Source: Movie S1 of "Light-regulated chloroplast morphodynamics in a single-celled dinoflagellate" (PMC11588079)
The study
The authors expose the nonmotile, crescent-shaped marine dinoflagellate Pyrocystis lunula (about 100 µm long, enclosed in a thick, stiff cell wall) to controlled light under the microscope. They measure the projected area of the chloroplast and the light passing through the cell, and model the time course.

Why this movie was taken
It is part of the basic description of cells, previously adapted to dim light, under constant white light of different strengths. Three panels show one cell each: left 0.6, centre 2.8 and right 41.4 mW/cm2. For comparison, cultures are grown at 0.27 mW/cm2. Bright-field, 40x objective, no stain or fluorescent marker; chloroplast material absorbs light and looks darker than the background. The paper calls the middle of the cell the cytoplasmic core area. The printed clock runs from 0.00 to 16.60 min over 167 frames, so about 6 s per frame. Scale bar 50 µm in each panel.

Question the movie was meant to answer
Does the distribution of chloroplast material in the cell change under constant white light, and does this depend on intensity?

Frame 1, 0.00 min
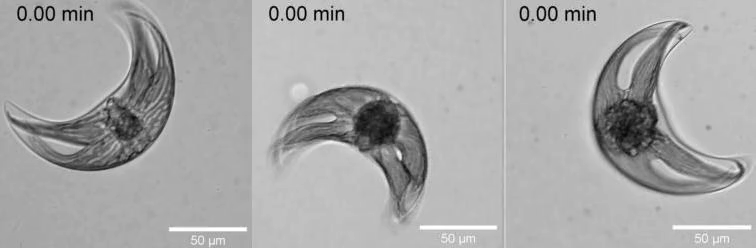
Each cell is one *Pyrocystis lunula*, a photosynthetic dinoflagellate that cannot swim away from strong light and is held in a fixed crescent by its stiff wall. Any adjustment of how much light it harvests must therefore come from rearranging its contents. In other work on this species, chloroplasts spread and retract around the core over the day-night cycle, and cytoskeletal filaments are implicated in such transport. Neither is visible here without a label. The experiment asks whether constant white light triggers redistribution within minutes, at about 2, 10 and 150 times the growth irradiance.

At the start, all three dim-adapted cells have chloroplast material deployed far into both arms. Absorbing, striated strands run from the core toward the tips and along the wall, an arrangement that probably favours light capture in dim conditions. Elongated clear openings between the strands are probably vacuolar space free of pigment. The cytoplasmic core is already the darkest region, though thick cytoplasm and the nucleus, probably housed there, may add to that density. The core is smaller and less opaque in the 0.6 mW/cm2 cell than in the other two, so the cells differ before any visible response and each is best compared with its own start.

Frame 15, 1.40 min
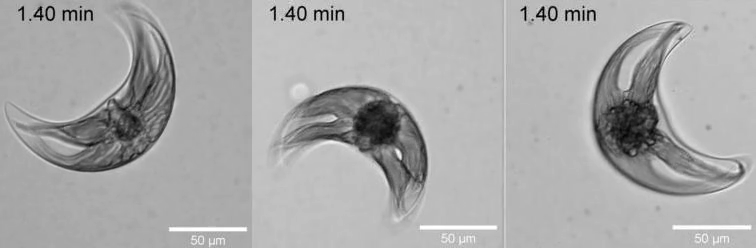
All three cells have begun to rearrange their chloroplast material within about 1.4 min, while their stiff walls keep the same outline. The 0.6 mW/cm2 cell shows it most clearly: the absorbing strand in one arm thins near the tip and gathers into a blunt, tapered mass closer to the core, and the fine striations in the other arm merge into fewer, darker cords. Little moves in the first half minute, and most of this appears after about 0.9 min.

The 2.8 mW/cm2 cell clears pigment from one arm tip, and the strands of the 41.4 mW/cm2 cell coarsen. No core has clearly enlarged, so the material is mainly bundling and starting to pull inward. Bundling is probably cytoskeleton-driven, and by stacking chloroplasts it would cut their light exposure, though small shifts in depth could also sharpen strands. The early response is not stronger in brighter light, but with one cell per intensity that says little about dose.

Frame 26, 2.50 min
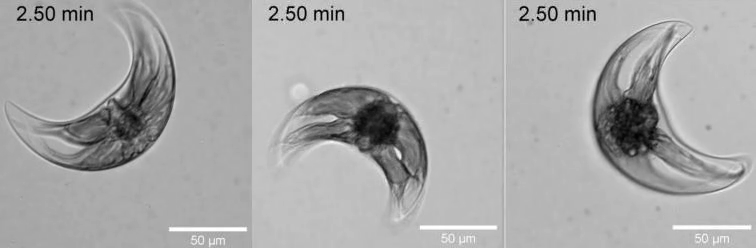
The chloroplast is now being drawn out of the arm tips toward the core, so the earlier bundling has become directed retraction. In the 2.8 mW/cm2 cell, the absorbing lobe of one arm forms a blunt, squared front by about 2.0 min, leaving only thin, branching threads that still reach the tip. The front then barely advances. The threads are probably cytoplasmic strands that stay anchored while chloroplast slides back along them, perhaps pulled by cytoskeletal motors.

The 0.6 mW/cm2 cell is withdrawing from both arms. The arm whose tip emptied first changes little more, but in the other the strands slide coreward and leave the outer part paler, so that this arm has lost about two fifths of its absorbance since the start. In the 41.4 mW/cm2 cell, the strands in both arms become paler and narrower while the core looks slightly denser, consistent with inward transfer, though stacking in depth could contribute. No core has grown much in outline. Withdrawal shrinks the light-absorbing area, but all three cells still hold much pigment in their arms, and the loss is no faster in the brightest light than in the dimmest.

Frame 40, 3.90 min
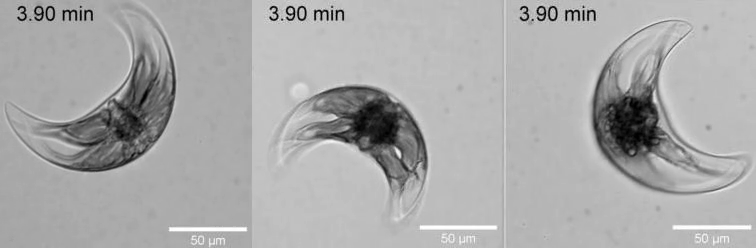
The cells now diverge: the 41.4 mW/cm2 cell and part of the 2.8 mW/cm2 cell keep withdrawing chloroplast, while the 0.6 mW/cm2 cell stops. In the 41.4 mW/cm2 cell the last pigment leaves both arm tips between about 3.2 and 3.5 min. By 3.9 min one arm holds a tapering tract that still passes the middle of the arm, and the other only thin, pale strands beyond the core. The core barely widens, probably because arriving chloroplasts pack into a region already nearly opaque, where extra pigment adds little visible darkening.

The two arms of the 2.8 mW/cm2 cell differ. The arm with the squared front empties its outer half about as fast as the brightest-lit cell; the front itself creeps inward at only about 3 µm/min, and a neighbouring strand kinks near the end of the interval, perhaps because it goes slack as it shortens. In the other arm a lobe draws back more slowly into a blunt front, trailing clear threads.

The 0.6 mW/cm2 cell withdraws from its second arm until about 3.3 min, when the outer part of that arm has lost about half its absorbance, then halts. Stronger light may therefore sustain retraction rather than start it sooner, though cell-to-cell variation could also explain this.

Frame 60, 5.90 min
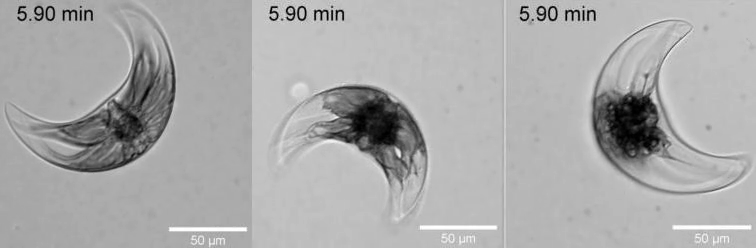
The 41.4 mW/cm2 cell has nearly finished withdrawing chloroplast from both arms. One arm's last tract shortens steadily into a small, branched stub, while pigment along the outer wall rounds into a blunt front beside the core. In the other arm, a dark bead forms the outer end of a thin dark strand and moves coreward at roughly 10 µm/min as that strand shortens, close to the stub's pace. The bead is probably chloroplast gathered at the tip of a retracting strand, although motor transport along the strand would look similar. The cleared arms now transmit most light, so pigment left in the crowded core is probably self-shaded.

The 2.8 mW/cm2 cell is now slower overall, mainly because of one arm, where the lobes draw back with ragged fronts and much pigment remains. In the other, the formerly squared front frays into narrow strands and the outer half is already largely clear.

The 0.6 mW/cm2 cell has turned around: in the arm that retracted last, strands slide slowly back toward the tip and the outer part darkens a little, so contraction is not being held at this intensity. The ranking now follows intensity, strengthening the case for dose-dependent retraction, though still from one cell each.

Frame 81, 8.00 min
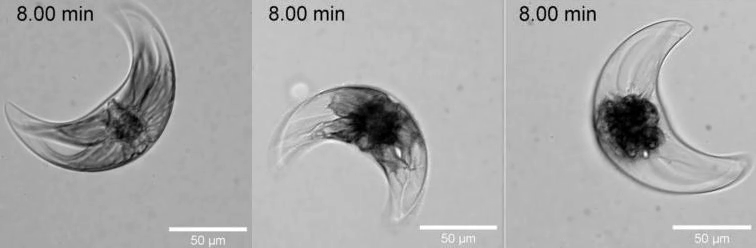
The 41.4 mW/cm2 cell nearly completes its retreat, gathering almost all its chloroplast into one compact, lobed mass at the core. The branched stub merges into a rounded lobe by about 7.0 min. In the other arm, the bead approaches the core at roughly 7 µm/min, slowing to about 6, and has almost merged with it by 8.0 min. The core margin then tightens only slightly, so this cell is probably close to a packing limit. Faint, pigment-poor strands persist in the cleared arms, perhaps a cytoplasmic scaffold that could guide chloroplasts back out.

The 2.8 mW/cm2 cell is still retracting. One arm's ragged lobes shrink toward the core and expose a branching network of threads, while the other arm's broad lobe creeps inward more slowly. The arms thus retract at different rates, suggesting local control or drag.

The 0.6 mW/cm2 cell does the opposite and continues to send chloroplast back out. Its strands lengthen toward both tips, and the outer arms now absorb about three fifths of their starting amount, up from about half at the low point. Constant light of this strength thus seems to cause a transient contraction that the cell then partly undoes, as it would if it adapts to the light step.

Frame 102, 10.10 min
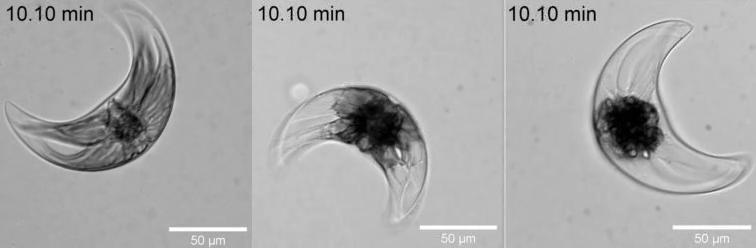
The 2.8 mW/cm2 cell is now the only one still clearly withdrawing chloroplast, and it has slowed. The broad lobe's ragged front creeps coreward at no more than about 1 µm/min, while pigment on the other side of the core thins into paler patches and threads. Its core becomes more sharply set off as these flanks lighten, consistent with chloroplast packing inward. Slower movement could reflect crowding, drag from the remaining strands or a weaker light signal; the frames cannot separate these. A clear opening beside the core barely moves as pigment drains around it, so it is probably vacuolar space.

The 41.4 mW/cm2 cell holds its compact mass under continuing light. Its margin smooths slightly into small, rounded, paler lobes, the bead is no longer distinct from the mass, and no pigment returns to the arms.

The 0.6 mW/cm2 cell is still moving chloroplast outward: in one arm a dark strand again reaches close to the tip it left in the first two minutes, and the other arm keeps darkening outward. The same continuous light thus goes with outward movement in one cell, inward movement in another and a held contraction in the third, so the cells are probably approaching different steady distributions rather than one endpoint at different speeds.

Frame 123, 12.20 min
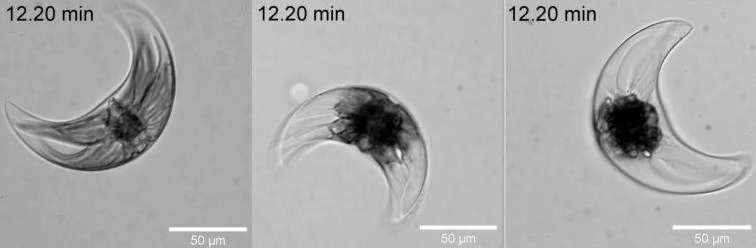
The system is settling: chloroplast transport has become small in all three cells, although the light is still on. The 2.8 mW/cm2 cell still makes modest adjustments. The branched, pigmented threads in one arm thin and simplify near the core, while the other arm's ragged front scarcely advances and its edge resolves into short fingers. Its last pigment is probably held by anchored strands or crowding, or inward and outward transport now nearly balance.

The 41.4 mW/cm2 cell keeps its compact mass. Only its margin remodels, as small pale-centred lobes become better defined, probably vesicles or vacuolar pockets squeezed between packed chloroplasts, though a slight focus shift could contribute. With no pigment re-entering the arms, the contracted state is maintained for minutes.

The 0.6 mW/cm2 cell goes on re-extending, but more slowly. Its outer arms now absorb about seven tenths of their starting amount, and the clear openings between strands stand out as the strands beside them refill. The three cells therefore look increasingly like graded plateaus, one of them reached from the contracted side, supporting different endpoints over different speeds, still with one cell per intensity.

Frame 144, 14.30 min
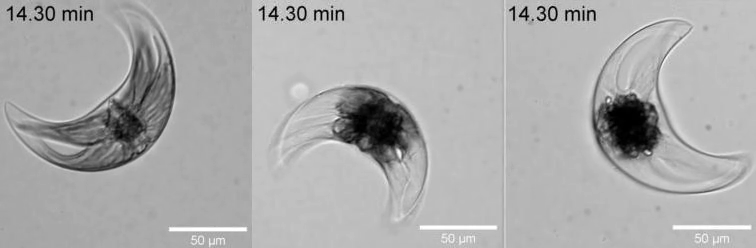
All three cells hold close to the distributions they had reached, so under constant light the chloroplast now seems to be maintained in place rather than transported over long distances. Only the 2.8 mW/cm2 cell still adjusts noticeably. The ragged, branching fringe on one side of its core draws in slightly and rounds into pale-centred lobes, resembling those around the 41.4 mW/cm2 core. Such lobes appearing in both cells suggest a common late packing step, perhaps chloroplast-bearing cytoplasm relaxing around vacuolar pockets as strands shorten, though the lobes' contents cannot be identified without a label.

The 41.4 mW/cm2 cell changes only in fine detail at its margin, and its arms stay cleared. The 0.6 mW/cm2 cell completes most of its re-extension: the outer arms darken only slightly further and do not regain their starting density, having recovered about half of what they lost. It shows no second retraction to suggest that it is merely slow. This strengthens the reading of intensity-graded plateaus, within the limits of one cell each and a few minutes' observation.

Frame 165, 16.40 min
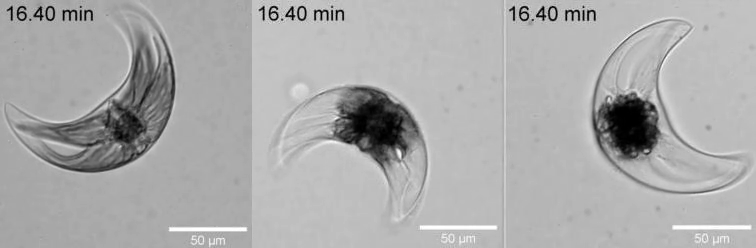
All three cells end with chloroplast distributions close to those of two minutes earlier, so the plateaus persist under continuing light. The 41.4 mW/cm2 cell keeps its packed mass and cleared arms, with only slight shifts among the marginal lobes. This shows a sustained contracted state, without visible re-expansion, but not whether holding it needs continuous motor activity or just stable anchoring.

The 2.8 mW/cm2 cell still makes short-range adjustments: the pale-centred lobes on one flank become less distinct and give way to a darker, finger-like fringe, with almost no further retreat. Those lobes may therefore be changeable pockets rather than a final packing stage, which weakens my earlier suggestion of a common late step. In the 0.6 mW/cm2 cell, one probable vacuolar opening clears a little more while the strands stay spread.

Redistribution within minutes is thus clear, and its extent follows intensity here, probably balancing light capture against overexposure. One cell per intensity cannot establish the dose relationship, and photoprotection was not measured.

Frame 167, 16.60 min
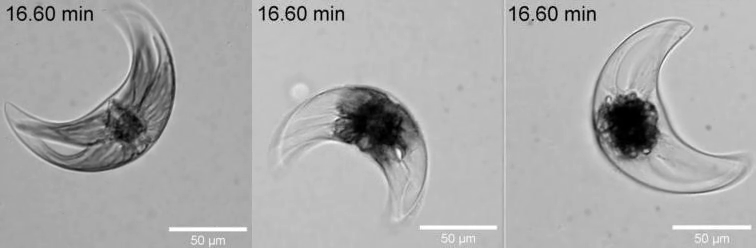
None of the three cells visibly redistributes its chloroplast in these last 12 seconds. The 0.6 mW/cm2 cell keeps its re-extended strands, the 2.8 mW/cm2 cell stays partly retracted with its fringe unchanged, and the 41.4 mW/cm2 cell holds its packed core and cleared arms, down to the same small lobes at its margin. So short an interval adds little to the case for plateaus: even at the 10 µm/min seen earlier, material would have moved only about 2 µm, and the 2.8 mW/cm2 cell's late creep would be undetectable.

The movie therefore ends with three graded distributions under continuing light, the brightest-lit cell being the most contracted and the dimmest-lit one having reversed most of its early loss of area. It cannot show whether these states would last for hours or relax once the light dims. In another movie of this study, a cell packed at 7.6 mW/cm2 spreads out again over tens of minutes in dim red light; following single strands there would test whether the pigment-poor strands guide chloroplasts back out.

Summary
*Pyrocystis lunula* cannot swim from light, and its stiff wall fixes its shape, so it changes its light exposure by moving chloroplast inside the cell. At 0.00 min all three dim-adapted cells spread chloroplast strands far into both arms. Within about 1.4 min the strands bundle and begin to withdraw, at all three intensities and at similar early rates. The 41.4 mW/cm2 cell empties its arm tips by about 3.5 min, packs nearly all its chloroplast into the core by 8 min and holds it there. The 2.8 mW/cm2 cell retracts more slowly overall, because one of its arms lags, settles after about 12 min, and keeps a broad fringe around the core. The 0.6 mW/cm2 cell withdraws from both arms until about 3.5 min, then reverses and slowly sends its strands back toward the tips, levelling off by about 14 min. Cytoskeletal motors probably drive the transport, but none are visible. Packing probably shades chloroplasts from excess light.

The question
Yes: chloroplast distribution changes under constant white light, and in these cells the lasting change increases with intensity. Comparing 0.00 with 8.00 min shows the redistribution. By 16.60 min the absorbing area is about 97% of its start at 0.6, 58% at 2.8 and 44% at 41.4 mW/cm2, although the 0.6 cell had dipped to about 89% near 3.9 min. The early minutes do not follow this ranking, so intensity seems to set the extent and persistence of retraction more than its onset. The movie answers redistribution clearly but dose dependence only partly. It has one cell per intensity, different starting cores and no dim-light control. In another movie of this study a cell in dim red light kept its absorbing area within a few percent for 15 min, which suggests that handling alone does not cause the retraction.

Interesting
1. The 0.6 mW/cm2 cell retracts chloroplast in both arms, then re-extends it under unchanged light. The outer arms fall to about half their starting absorbance and return to about three quarters. This could be adaptation to a light step, with sustained contraction needing stronger light; another cell of this study, at 7.6 mW/cm2, stayed contracted through 15 min of light. I am confident of the reversal, since strands slide tipward while the wall stays equally sharp, but not of its cause or generality. Area traces from many cells with intensity steps would test it.

2. The two arms of the 2.8 mW/cm2 cell retract differently: one clears its outer half nearly as fast as the 41.4 mW/cm2 cell, while the other lags and keeps much of its pigment. Local light sensing, or uneven anchoring and drag, could explain this. I am confident of the asymmetry, not its cause. Illuminating one arm alone would show whether the signal stays local.

3. Pigment-poor strands remain in the cleared arms, and in the 41.4 mW/cm2 cell a bead at the end of a shortening strand moved coreward at about 10 µm/min, slowing to 6 near the core. The strands may be reusable tracks: another cell of this study re-extended chloroplast into cleared arms over tens of minutes of dim red light. Their persistence is fairly clear; their function is a guess. Actin and microtubule labelling, inhibitors, and following single strands through re-extension would test it.

